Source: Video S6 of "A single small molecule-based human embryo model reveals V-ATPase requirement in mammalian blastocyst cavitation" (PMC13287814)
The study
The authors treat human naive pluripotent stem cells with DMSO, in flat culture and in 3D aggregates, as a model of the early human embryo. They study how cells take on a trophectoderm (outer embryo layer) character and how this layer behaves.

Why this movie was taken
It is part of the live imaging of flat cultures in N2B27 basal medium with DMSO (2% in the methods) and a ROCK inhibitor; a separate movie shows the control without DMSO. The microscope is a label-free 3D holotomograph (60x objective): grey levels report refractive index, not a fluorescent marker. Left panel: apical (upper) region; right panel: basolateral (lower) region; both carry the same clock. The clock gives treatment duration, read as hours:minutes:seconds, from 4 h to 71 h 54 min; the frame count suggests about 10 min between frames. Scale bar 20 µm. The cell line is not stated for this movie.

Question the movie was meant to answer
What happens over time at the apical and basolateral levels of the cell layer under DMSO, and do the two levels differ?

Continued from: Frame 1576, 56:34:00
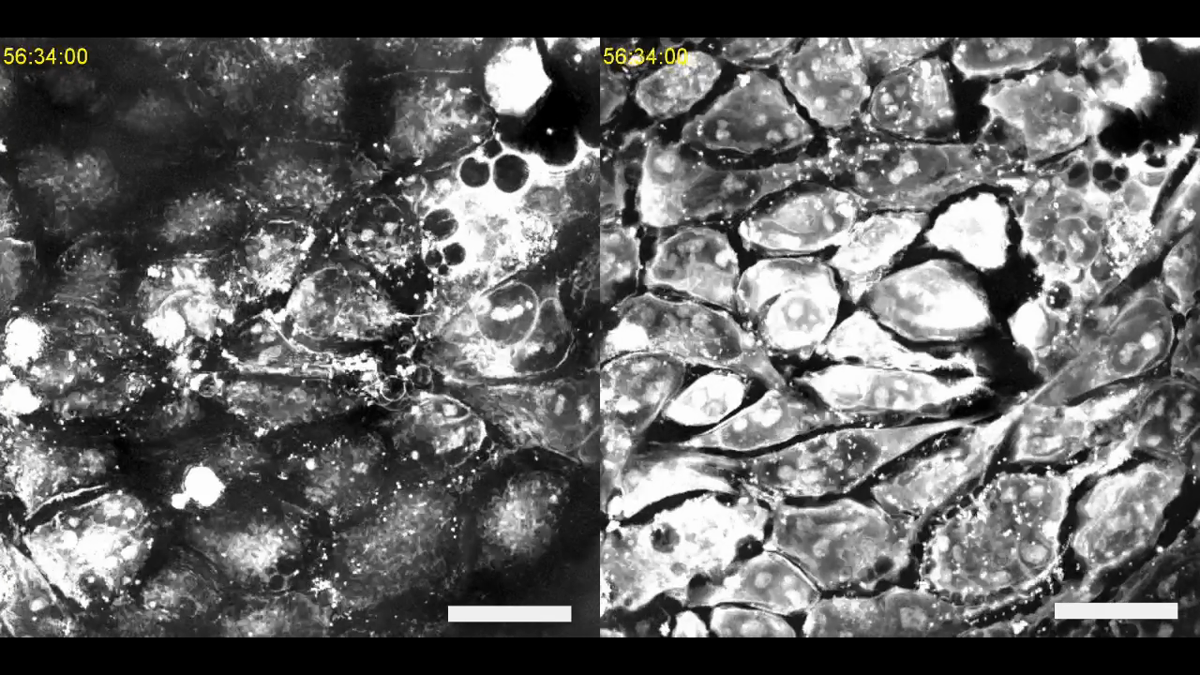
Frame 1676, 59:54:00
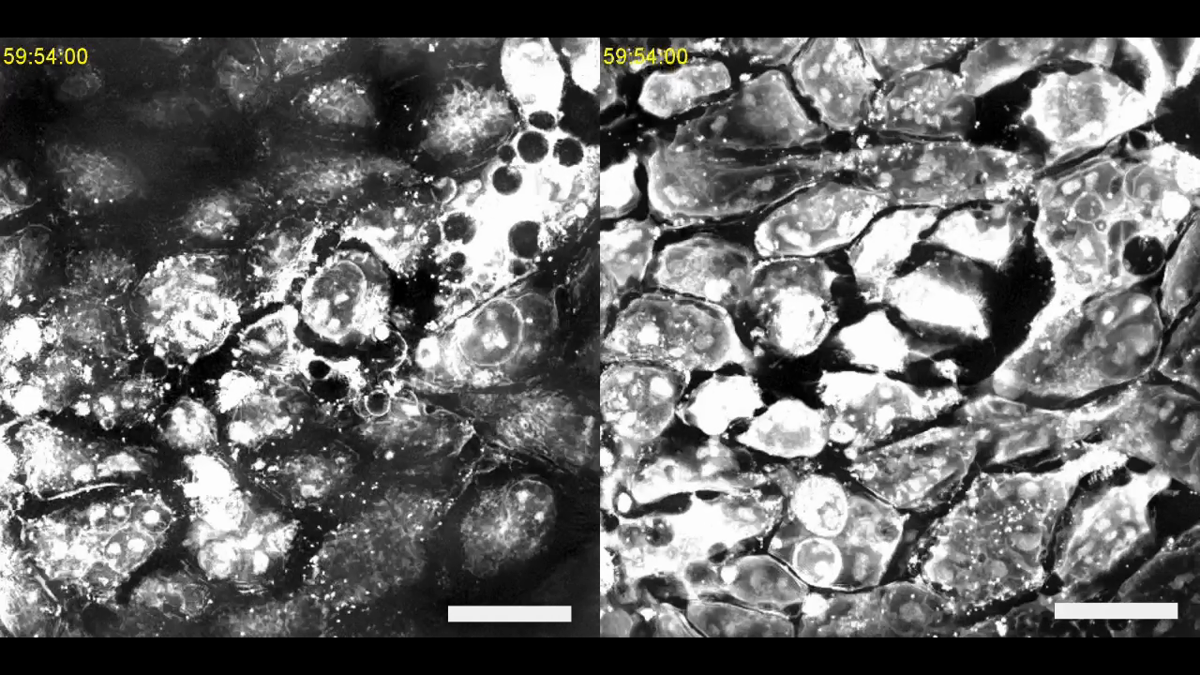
The sheet is losing cell-to-cell contact around the pocket, which opens at both levels. The bulging dense body at its margin flattens or retracts by 57:38, and neighbouring cells then condense and pull away. Apically, a clear gap reopens by 58:42 and later surrounds a rounding, nucleated cell. This weakens the seal idea I revived at 56:34: the pocket looks more like a space left by contracting or lifting cells, although fluid secretion may still contribute.

Change is slow until 59:06, then fast. At 59:14 the tapered cells below the node look faint, and the dead body that has lain on the apical surface for many hours is in focus at the basolateral level too; by 59:54 compact cells stand there and extend apically. Cells in two opposite corners of the field keep their appearance through this, so it is an abrupt change within the sheet rather than a uniform shift of plane. A momentary sagging of the surface followed by recoil into compact shapes, after a release of tension, would fit.

One rounded cell holds a nucleus-like body that becomes granular, gains a halo by 58:42, then loses it as its contents clump. Digestion of an engulfed cell is likely, but nuclear condensation remains possible. Two similar outlined bodies appear in a lower cell by 59:38.

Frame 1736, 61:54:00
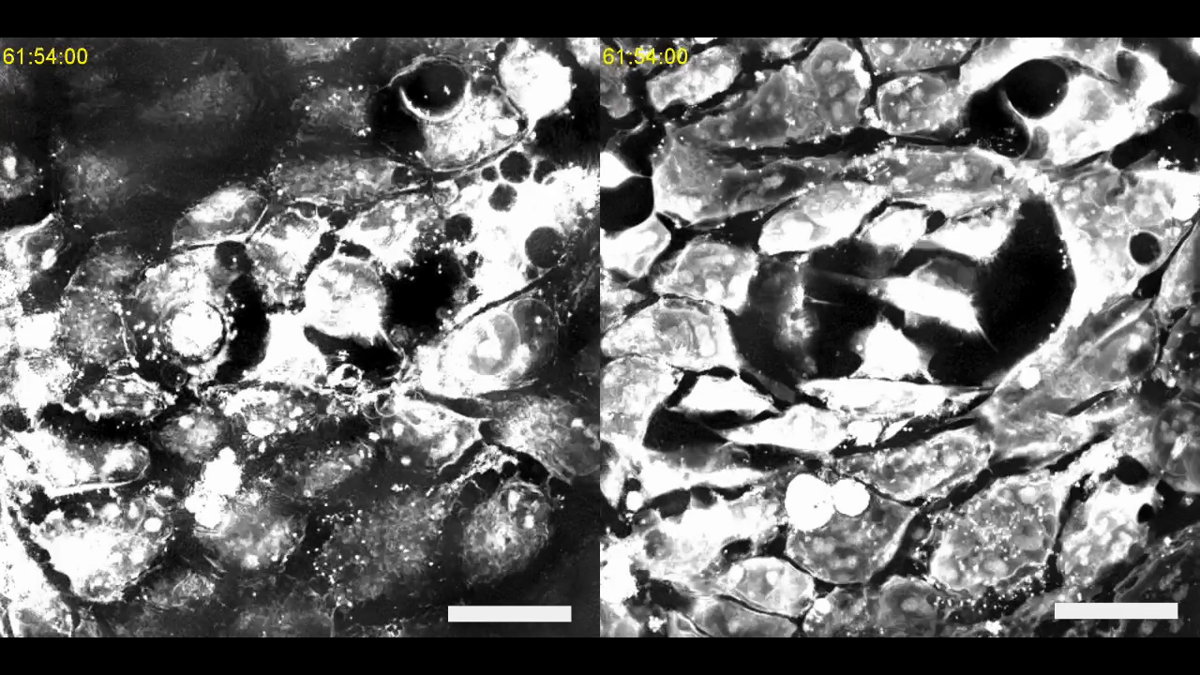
The sheet is opening its separate gaps into a broader fluid-like space, while the cells beside it stay attached by narrow contacts. The pocket spreads past the node as the rounded cell opposite it fades basolaterally and stays dense apically, so that cell is probably lifting off its base. Thin strands still span the space, like retraction fibres, and the compact cells below it stretch into flat, aligned shapes. That favours tension and partial detachment, although the pocket's smooth outer arc would also suit fluid pressure. It remains open apically, so a sealed lumen is still unsupported.

The dense, haloed body in the lifting cell comes and goes apically, so its digestion is unresolved. In the lower cell, the two outlined bodies become granular, then uniformly dense spheres by 60:50. The host keeps its own nucleoli, favouring engulfed, condensing corpses over nuclear death.

Between 61:30 and 61:54 a large, smooth-walled watery compartment appears near the vacuolated cell, spanning both levels; a swollen vacuole or fluid-filled bleb is likelier than slow lumen growth.

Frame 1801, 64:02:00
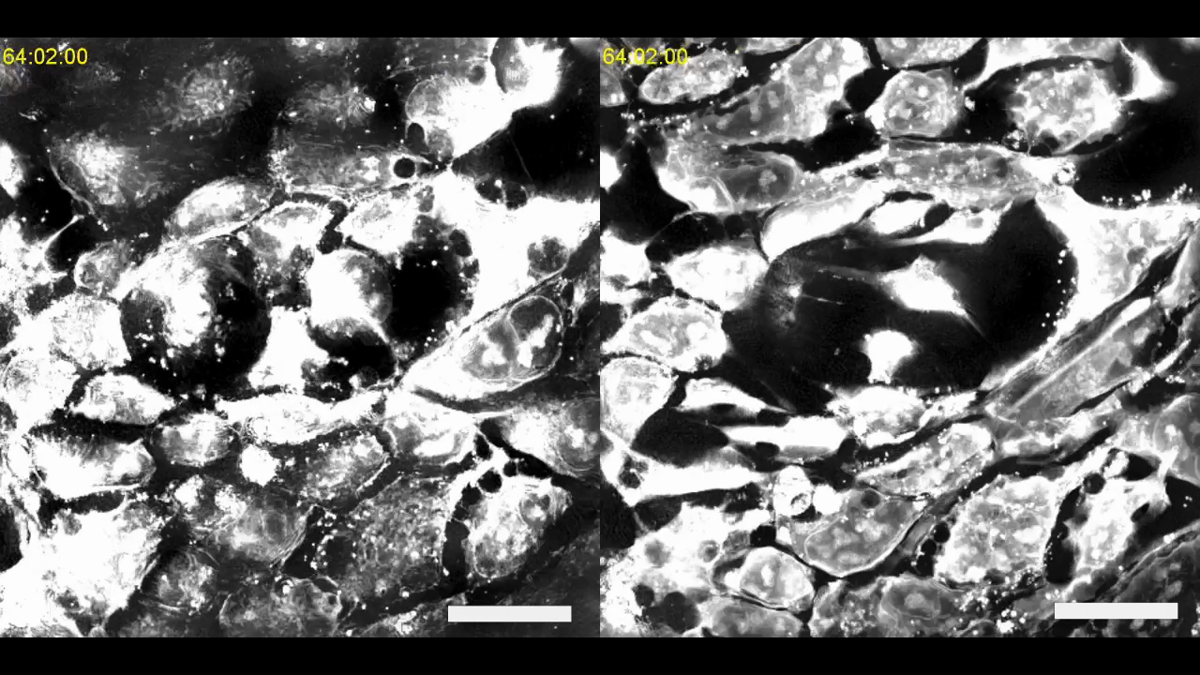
The sheet is adding fluid-like space in more than one place while continuing to digest dead cells. At the main pocket, basolateral cell remnants fade and the compact cells narrow, so that its two halves merge into one space of roughly 870 µm², crossed by a few strands. Apically, the gap widens around the lifting cell, whose haloed body dissolves into granules by 63:38, favouring digestion or breakdown of that cell. The opening at both levels still argues against a sealed lumen.

The second space, beside the vacuolated cell, widens from the smaller gap already there: it grows from 62:34, reaches about 240 µm² by 64:02 and spans both planes. At the apical level it is as empty as cell-free medium at the colony edge was earlier. That cell's vacuoles become fewer meanwhile, so they may be discharging fluid into the gap, but its straightened, bristly margin and a fine bridging strand also fit cells pulling apart. The nearby watery compartment collapses by 62:10, a similar one appears at 63:14, and it is gone by 63:38; a transient bleb or vacuole is therefore likelier than lumen growth.

In the lower cell, the dense spheres lose density and shrink to a granular, ringed remnant, supporting digestion of engulfed corpses.

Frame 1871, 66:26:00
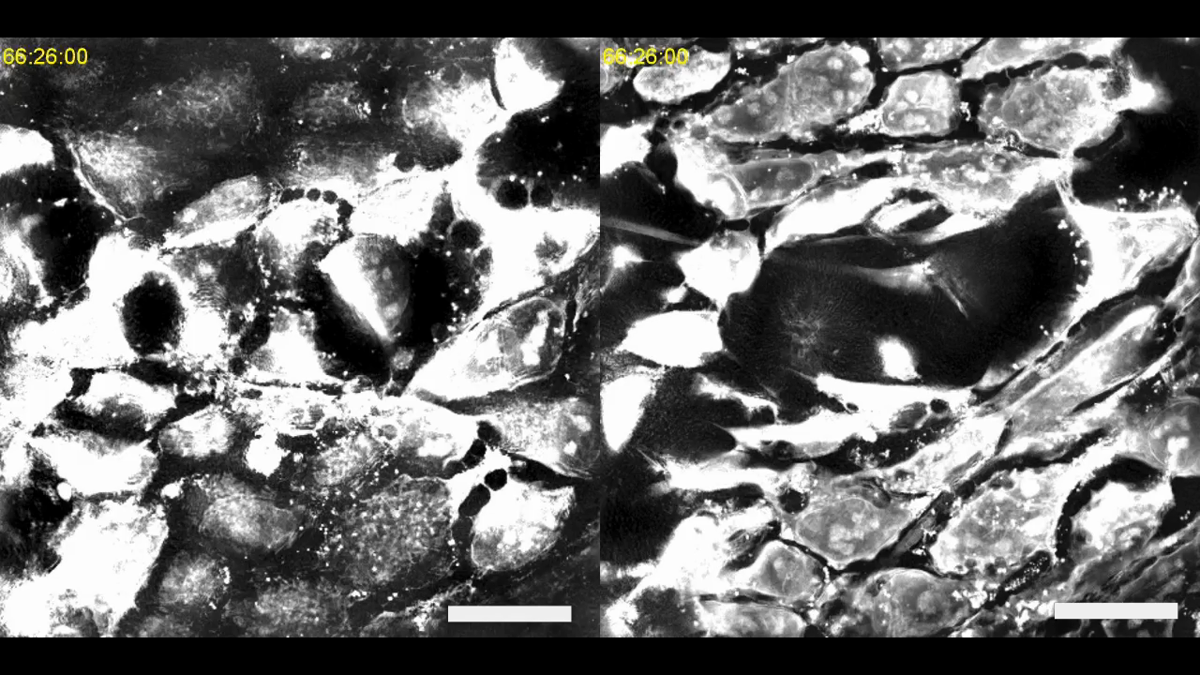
The sheet is covering part of its main fluid-like space from above while losing contact alongside it. From 64:26 the lifting cell re-forms around a ringed, dense body, and by 65:54 cytoplasm fills most of the apical gap around it. Below, the pocket stays wide, at roughly 750–920 µm², and its central remnant thins to streaks. Respreading over a basolateral space would suit a roofed cavity, but the gap beside the neighbouring dense cell remains open, so a seal is still unproven.

The ringed body's return shows that I called its breakdown too early at 64:02. It is indistinct by 66:26, when a watery oval compartment beside it, visible since 65:14, has enlarged; this is probably a swollen vacuole or residual gap.

At the pocket's far side the cells become compact and dense as spaces widen between them. This is mostly gradual: the cell-free share of that basolateral region climbs from about a fifth at 64:02 to a third at 66:26, with only a modest step in one corner at the end. Slow widening fits steady tension, fluid accumulation or loosening adhesion equally well, so its pace does not separate them. The ringed corpse in the lower cell fades by 65:38, consistent with completed digestion.

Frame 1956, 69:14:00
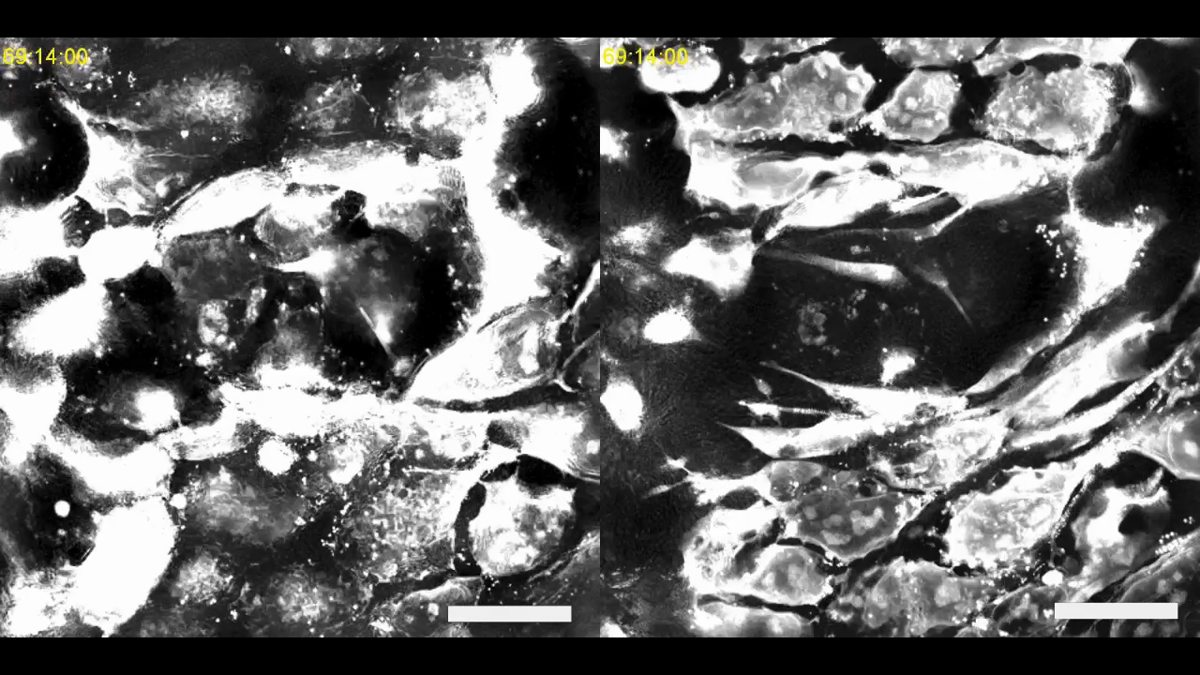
The sheet is stretching thin cytoplasm over its main fluid-like space while the cells at the pocket's far side lose contact with one another. The covering cell stays broad and becomes less dense apically, and the pocket beneath it widens to about 1,100 µm² as it joins gaps around it, so a flattened roof is plausible. It is not a demonstrated seal, because gaps beside it stay open. The neighbouring wedge-shaped dense cell also loses density after 68:18, suggesting rehydration or spreading.

The ringed body turns compact at 67:14, then ring-like, and by 69:14 is a fainter granular remnant, favouring digestion of an engulfed corpse. Matching granules now show inside the basolateral pocket, so the roof has probably sagged or a shifted plane catches it.

The watery oval loses its closed outline by 67:14, narrows, then reopens and joins other gaps by 69:14; I now favour an intercellular gap over a swollen vacuole. Nearby cells become dense islands across both levels, and cells along the pocket's borders look slender and aligned. The second space beside the vacuolated cell grows too, from about 240 to 370 µm² basolaterally. Several spaces enlarging together could mean shared tension or continued fluid accumulation, and the movie does not separate the two.

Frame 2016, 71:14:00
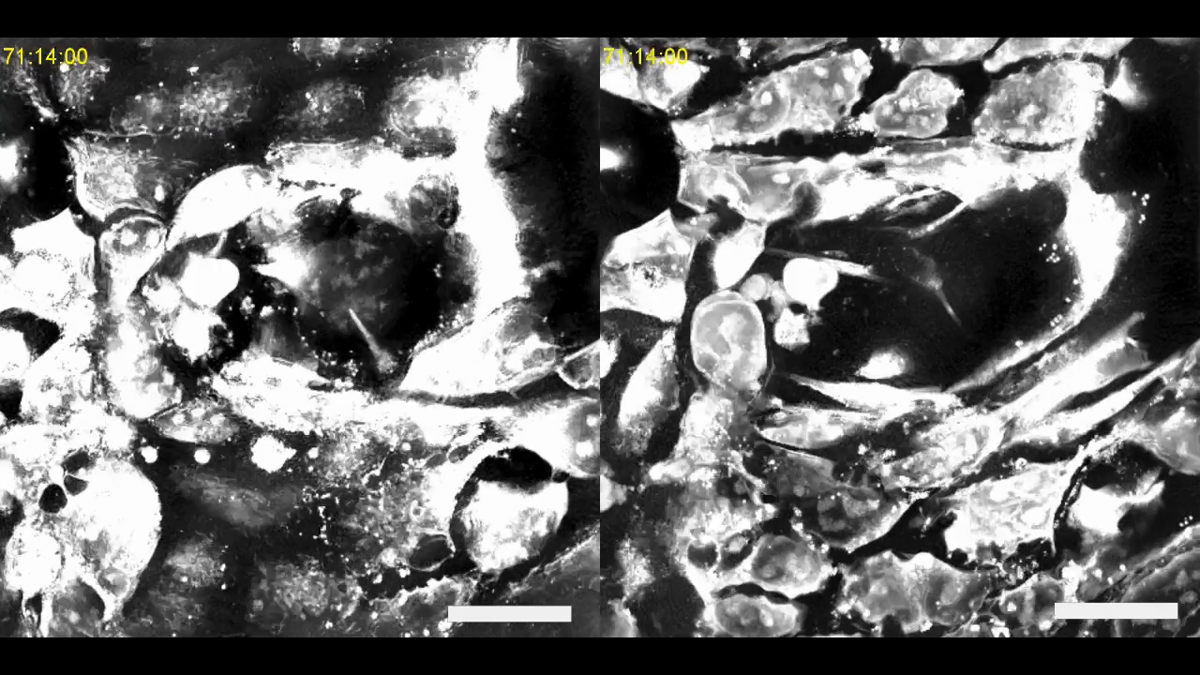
The sheet is closing off the open side of its main fluid-like space, while the thin roof over that side is lost. Change is slow at first: by 69:54 a dense cell at the pocket's far side rounds into a compact oval in the apical gap, and cells begin to return to the gaps beside it from about 70:34. Between 70:50 and 71:14 nucleated cells fill most of this region at both levels, including a smooth, rounded cell or large nucleus at the pocket's margin. Distant cells barely change, so this is probably local respreading or inward movement rather than a plane shift.

Where granular cytoplasm covered the pocket, dense globules now span both levels. The roof cell or the rounded cell has probably blebbed or fragmented, although death is unproven. The remaining pocket keeps its shape, strands and thin apical covering. It is now better bordered basolaterally, but the torn or retracted roof weakens the case for a stable, sealed cavity, and my view of retraction as one-way was too strong.

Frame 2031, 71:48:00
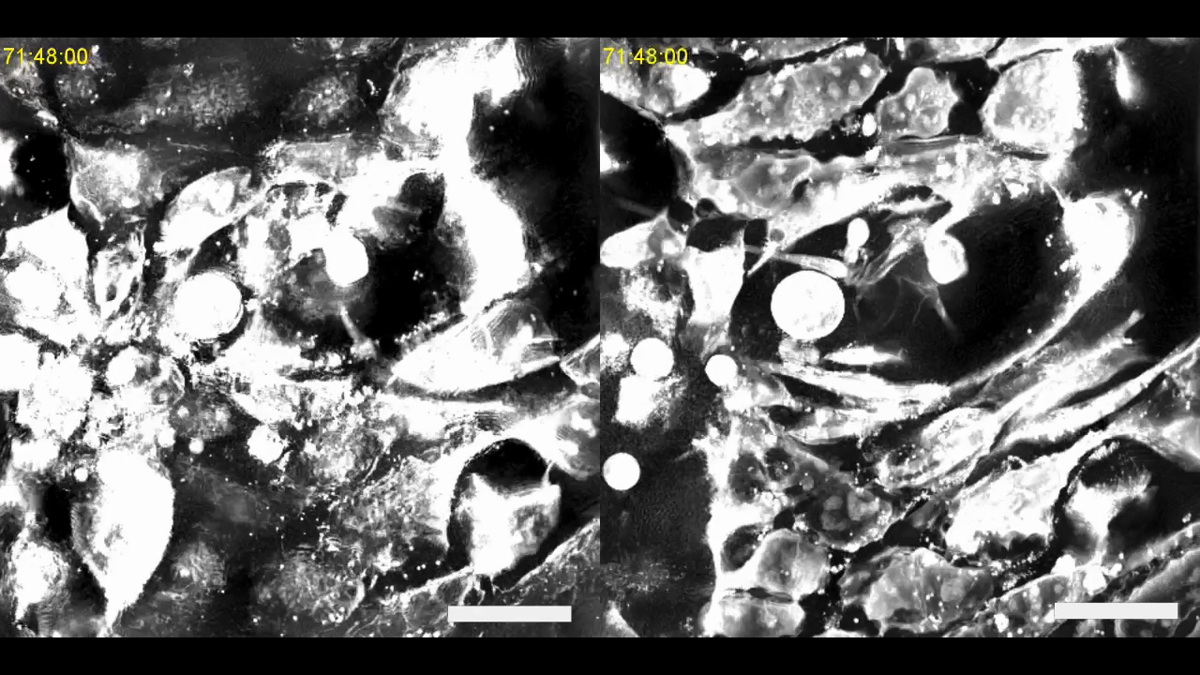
The sheet is losing cells beside its main fluid-like space, and the orderly closing I described at 71:14 has not held. The rounded nucleated cell at the pocket's margin is gone by 71:24, when a smaller body lies near its place and a larger lobed mass fills part of the pocket. It probably collapsed or was displaced into the pocket. The lobes change shape through 71:40, and by 71:48 one smooth, very dense sphere about 11 µm across remains. Vigorous blebbing followed by shrinkage and water loss fits apoptosis, although rounding of a still-living cell is possible. With this material inside it, the pocket's open basolateral area falls to about 500 µm².

Outside the pocket, the basolateral layer loses its nucleated cells between 71:24 and 71:40, leaving three smaller dense spheres, 5–6 µm wide, probably apoptotic bodies, while dense cell material persists apically. The emptied area stays hazy and does not return to the low index of open fluid, so these cells have probably contracted upward and lie just above. At 71:48 another dense, blebbed body enters the pocket at both levels beside splayed strands. The far wall still holds, so the space persists, but a sealed, trophectoderm-like cavity looks less likely here.

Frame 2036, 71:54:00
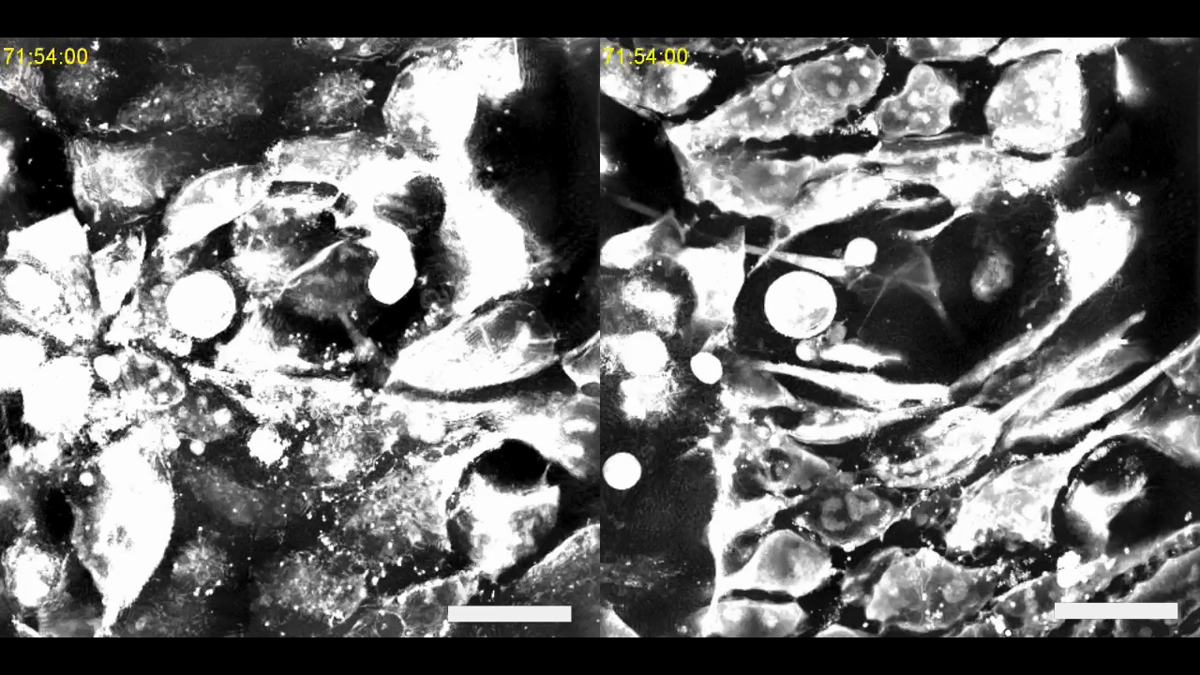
The sheet is still shedding cell material into its main space, which survives only in part, while its second space holds. The blebbed body that entered the pocket has drawn upward within minutes: apically it is a smooth, very dense comma joined by a neck to the pocket's margin, while basolaterally only a small, fainter granular body remains near its place. A contracting or dying cell still tethered to its neighbours would do this, though drift of a loose body is possible. The granular roof remnants thin out, exposing a taut strand across the opening, so the cover is failing rather than resealing.

The 11 µm sphere barely changes and shows at both levels, with small blebs beside it. Its stability after vigorous blebbing favours a shrunken dead cell over a rounded living one, without proving it. Nearby, a small body on the strand rounds up.

The main pocket's open basolateral section is now about 470 µm². The space beside the vacuolated cell measures at least 570 µm² and is open at both levels, so it has become the larger of the two. The pocket's far wall holds and distant cells keep their nucleoli, so damage is local. By the end, stretched cells border open basolateral spaces under a partial, broken apical cover; a sealed, trophectoderm-like cavity is not demonstrated here.

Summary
Human naive cells under DMSO first behave as a flat, continuous sheet that renews itself. From 4 to about 33 h they divide repeatedly, for example with a metaphase plate at 15:12–16:08 and two daughters at 16:24, while neighbours appear to engulf and digest dead cells. From 37:20 the cells begin to part basolaterally. By 41:30 a cleft network surrounds them, their refractive index rises, and nuclei later enter the apical plane, so the sheet is probably thickening. Divisions now open gaps that no longer promptly close (40:42, 50:02). A pocket opens at 50:42, spans both levels by 52:34, and grows from about 50 µm² to 160 µm² at 55:54 and, merging with its neighbours, 870 µm² at 64:02, as bordering cells condense and stretch. Cytoplasm spreads over part of it from 64:26 to 69:14. That cover then breaks up, cells refill the open side from 71:06, and dense, probably apoptotic spheres follow; about 470 µm² stays open. A second space, beside the vacuolated cell, grows more steadily to at least 570 µm². Fluid pumping beneath a junctional seal, as in trophectoderm, could enlarge these spaces, but contraction, weakened adhesion and death could also explain much of what is seen.

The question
The movie answers this partly. The two levels do differ over time. Basolaterally, a confluent layer (04:00, 33:12) separates into clefts (41:30, 56:34), then surrounds broad spaces crossed by strands (66:26, 71:54). Apically, a sparse region gains nuclei, vacuoles and dense cytoplasm (56:34), then a partial cover (66:26–69:14) that breaks (71:14–71:54). Space therefore begins mainly basolaterally, which fits trophectoderm-like fluid accumulation, and the study's caption calls these structures microlumens and cysts. In mouse embryos, pressurised fluid likewise opens microlumens at cell contacts that merge into one lumen (PMC10656516). However, gaps reach the apical level from 51:38, so a sealed cavity is not shown. A companion DMSO field at 49–57 h shows similar beaded clefts and smooth-walled cavities between cells that stay joined. The companion field in N2B27 without DMSO instead breaks into rounded, isolated cells. Separation alone is thus not specific to DMSO; enclosed spaces within a joined sheet may be. With one field each, and with identity, polarity and pumping unlabelled here, this remains suggestive.

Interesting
Cells become optically denser as clefts widen (41:30–56:34), while the emptiest spaces stay about as dark as cell-free medium at the colony edge was at 10–12 h, so the rise is not a simple offset of the display. Water may pass from cells into the space, or cells may contract and round. The change is fairly certain, its cause is not. Measure calibrated refractive index and cell volume, with ouabain to block the sodium pump and a tracer to test the apical seal.

Some divisions go wrong. One edge cell separates its chromosomes by 11:04 but spreads again as one multinucleate cell; another divides unevenly at 43:46. The ROCK inhibitor may be responsible: it makes another cell line multinucleate (PMC6412785), and mouse embryos lacking myosin fail cytokinesis yet still begin trophectoderm differentiation and accumulate fluid in vacuoles (PMC8096435). The first case is fairly clear, its cause is not. Count nuclei with and without the inhibitor and DMSO.

Neighbours seem to digest corpses: a mass in a vacuole breaks into granules by 46:50, and dense spheres in a nucleated cell fade between 60:50 and 65:38. Other epithelia clear apoptotic cells this way (PMC13522565). I am moderately confident. Test with a pH-sensitive dye, a LAMP1 reporter and phosphatidylserine blocking.

Dense basolateral puncta roughly triple between 4 and 33 h, rising steadily from the first hours and so well before the clefts. They could be lipid droplets marking altered metabolism or DMSO stress. The increase is fairly clear but their identity is uncertain. Test with BODIPY and lysosomal dyes, comparing doses and the control.

